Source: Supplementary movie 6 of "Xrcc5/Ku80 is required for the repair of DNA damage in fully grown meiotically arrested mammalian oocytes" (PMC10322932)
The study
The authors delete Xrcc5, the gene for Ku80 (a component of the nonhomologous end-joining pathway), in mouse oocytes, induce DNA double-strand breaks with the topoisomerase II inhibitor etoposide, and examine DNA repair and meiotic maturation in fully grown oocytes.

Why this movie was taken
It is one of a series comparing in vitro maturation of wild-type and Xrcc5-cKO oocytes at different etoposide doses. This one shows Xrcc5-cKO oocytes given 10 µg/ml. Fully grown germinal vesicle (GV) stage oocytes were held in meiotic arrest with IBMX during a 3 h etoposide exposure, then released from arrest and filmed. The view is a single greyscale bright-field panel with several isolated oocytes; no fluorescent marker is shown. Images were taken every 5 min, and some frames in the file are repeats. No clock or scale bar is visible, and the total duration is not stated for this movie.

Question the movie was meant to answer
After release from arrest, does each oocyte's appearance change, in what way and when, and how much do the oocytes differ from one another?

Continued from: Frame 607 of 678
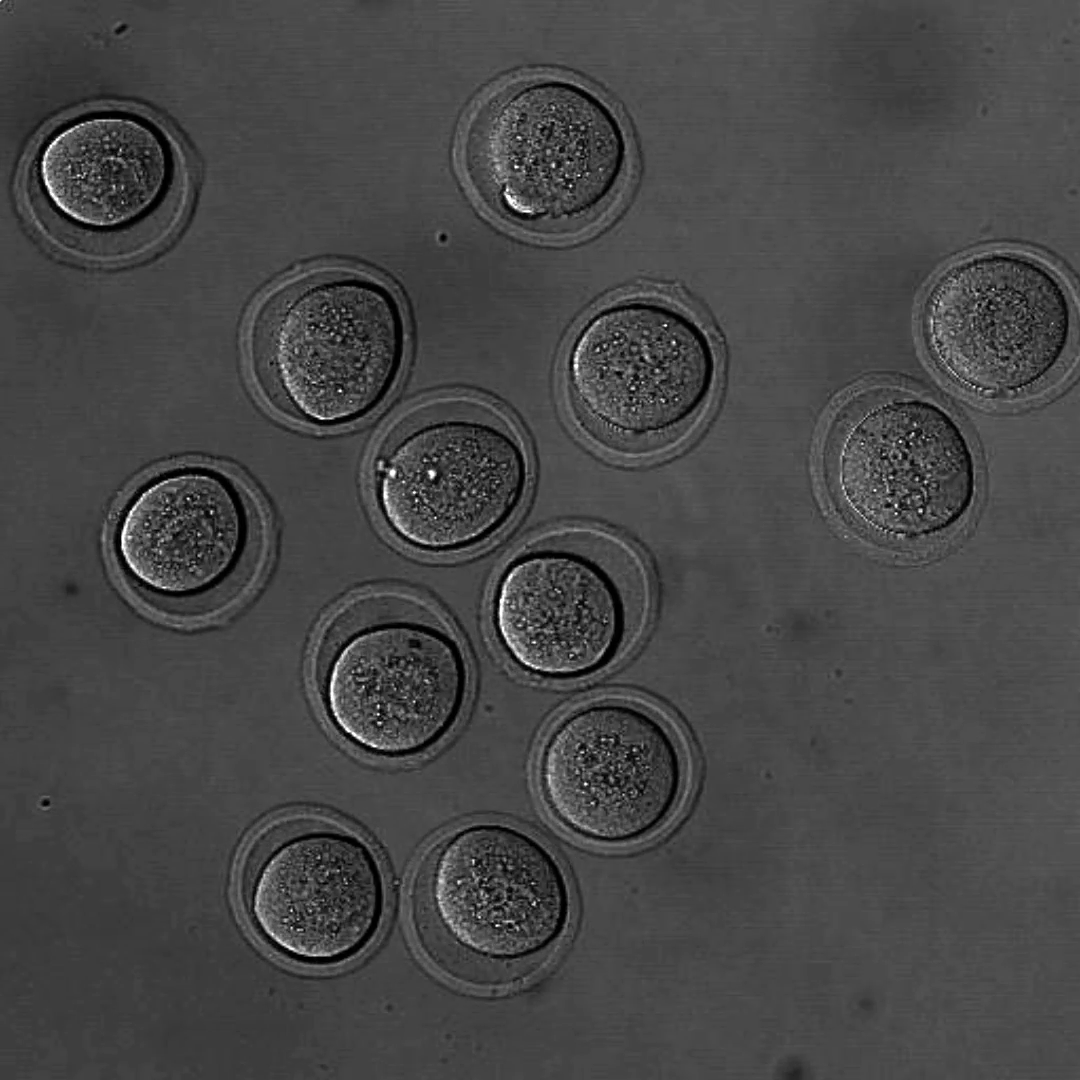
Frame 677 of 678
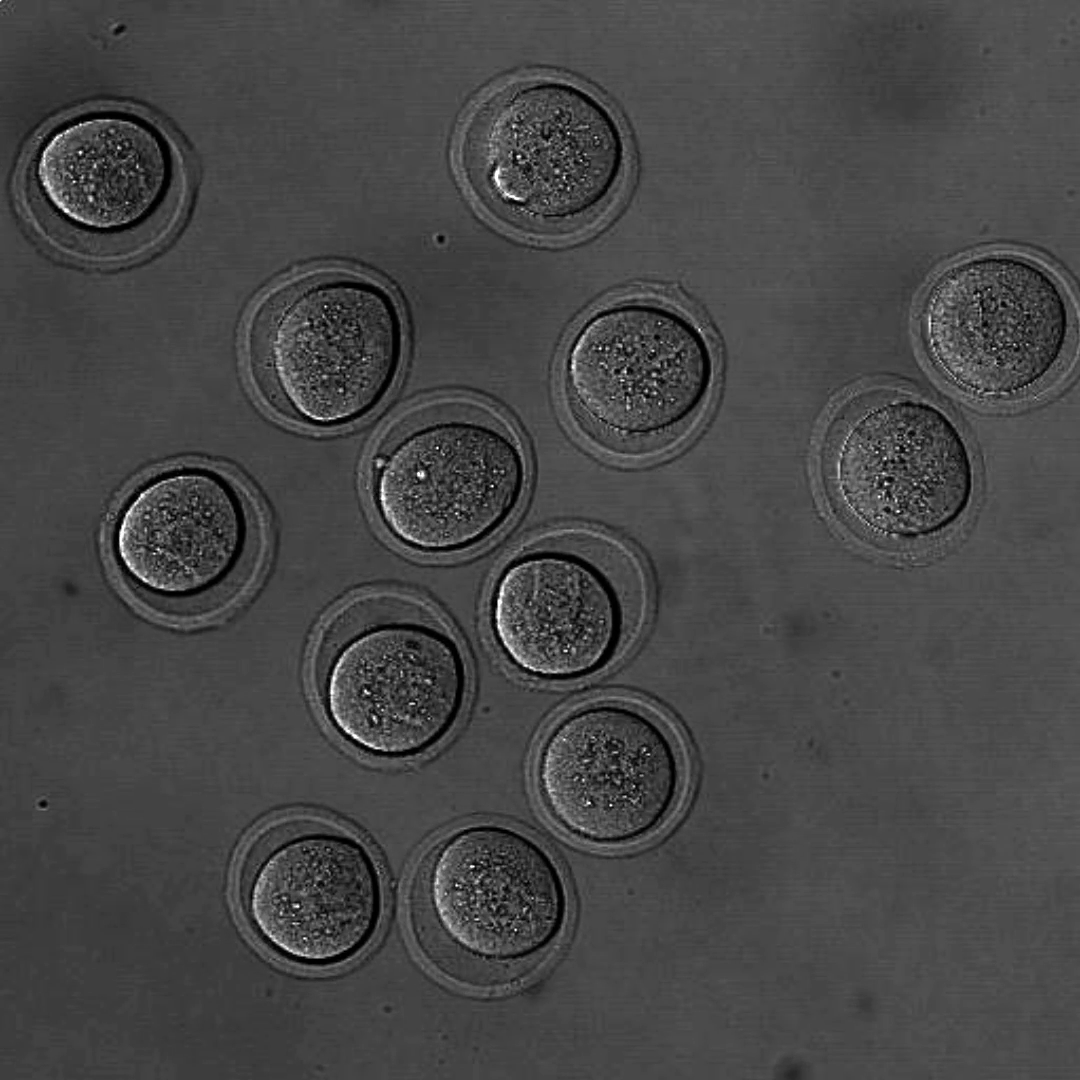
The top central oocyte has probably extruded a first polar body at about the normal time, while the other twelve still look blocked or delayed in meiosis I. Its cap, bounded by notches and about a third of the oocyte's width, persists for more than an hour to the end. That favours division over a transient bleb, although it stays flatter than the polar bodies of untreated oocytes, and without seeing chromosomes a stable bleb cannot be excluded. If division is real, APC/C became active enough to release cohesion in this cell; whether homologues separated correctly is unknown.

None of the others forms a furrow, polar body or new nucleolus, and all stay intact. Faint parallel streaks in one lower-central oocyte could be granules flanking a spindle, but none is resolved.

Filming ends at about 13 h, roughly 11.5–12.5 h after nuclear breakdown. By then nine of twelve untreated wild-type and seven of ten untreated Ku80-deficient oocytes in the same study have polar bodies. Wild-type oocytes given the same etoposide dose also show almost none. The failure to divide therefore follows etoposide in both genotypes, and this movie gives no reason to assign it to Ku80 loss. Filming is too short to tell a lasting arrest from a delay.

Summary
Fully grown mouse oocytes leave prophase when cAMP falls and CDK1–cyclin B dismantles the nucleus. To finish meiosis I, they must then activate APC/C, separate homologues and extrude a polar body. Each 5 min image is held for about four frames; the 159 distinct images span about 13 h.

These thirteen Ku80-deficient, etoposide-treated oocytes left prophase one by one. The first nucleoli vanished by frame 33 (about 40 min), and ten oocytes appeared to have resumed meiosis by frame 67 (80 min). The two left-hand oocytes, and probably one poorly focused cell at the far right, followed by frame 83 (100 min). This is normal timing, so DNA damage did not noticeably hold them in prophase.

Division then largely failed. No oocyte showed a furrow or polar body through frame 521 (about 10 h), when few untreated oocytes have divided either. One formed a cortical cap by about frame 573 (11 h), close to normal timing, which became a probable polar body. The other twelve stayed intact and undivided to the end (13 h), when most untreated oocytes have divided. A sustained spindle checkpoint could explain this, as known for etoposide-damaged mouse oocytes (PMC4659839), but nothing here shows it directly.

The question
Each oocyte appears to lose its germinal vesicle, marked by loss of the nucleolus and, where visible, the nuclear boundary. Frames 1, 33, 49, 67 and 83 show this. Losses are staggered over about an hour (about 35 to 100 min), although poorly focused nuclei make some times uncertain. Division varies less: twelve form no polar body, and one probably forms one (frames 573 to 677).

The movie answers the question well for order, timing and spread between cells, but bright-field cannot confirm chromosome separation. In the companion movies, nine of twelve untreated wild-type and seven of ten untreated Ku80-deficient oocytes form polar bodies, whereas wild-type oocytes given the same dose almost never do. The failure therefore goes with etoposide in both genotypes and cannot be assigned to Ku80 loss. Filming ends too soon after the normal division time to separate arrest from delay.

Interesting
The only oocyte that probably divided was among the later ones to lose its nucleolus, yet it divided on a normal schedule, about 10 h afterwards. It may simply have carried too little damage to engage the checkpoint, rather than slipping through it late. Confidence is low with one cell. Imaging γH2AX, chromosomes and securin in the same cells, with and without an Mps1 inhibitor, would test this.

Several oocytes flattened on one side and opened a wider gap under the zona, including the upper-left and lower-central cells (frames 127 and 435). Another formed sharp corners, one of which withdrew within about 10 min. Untreated oocytes in the companion movies show similar corners and flat sides, so this is probably ordinary meiosis I cortical behaviour rather than damage. Altered cortical tension or zona attachment is a guess; micropipette aspiration with actin and myosin imaging would test it.

The two left-hand oocytes kept distinct nucleoli longest, yet lost them in the same 5 min step (frames 75 to 79). Heavier damage may have slowed CDK1 activation, but an untreated Ku80-deficient oocyte kept its nucleolus longer still, so ordinary variation is the simpler reading. Confidence in the order is good, in its cause low. γH2AX staining timed around breakdown, with Chk1 or ATM inhibition, could distinguish these.

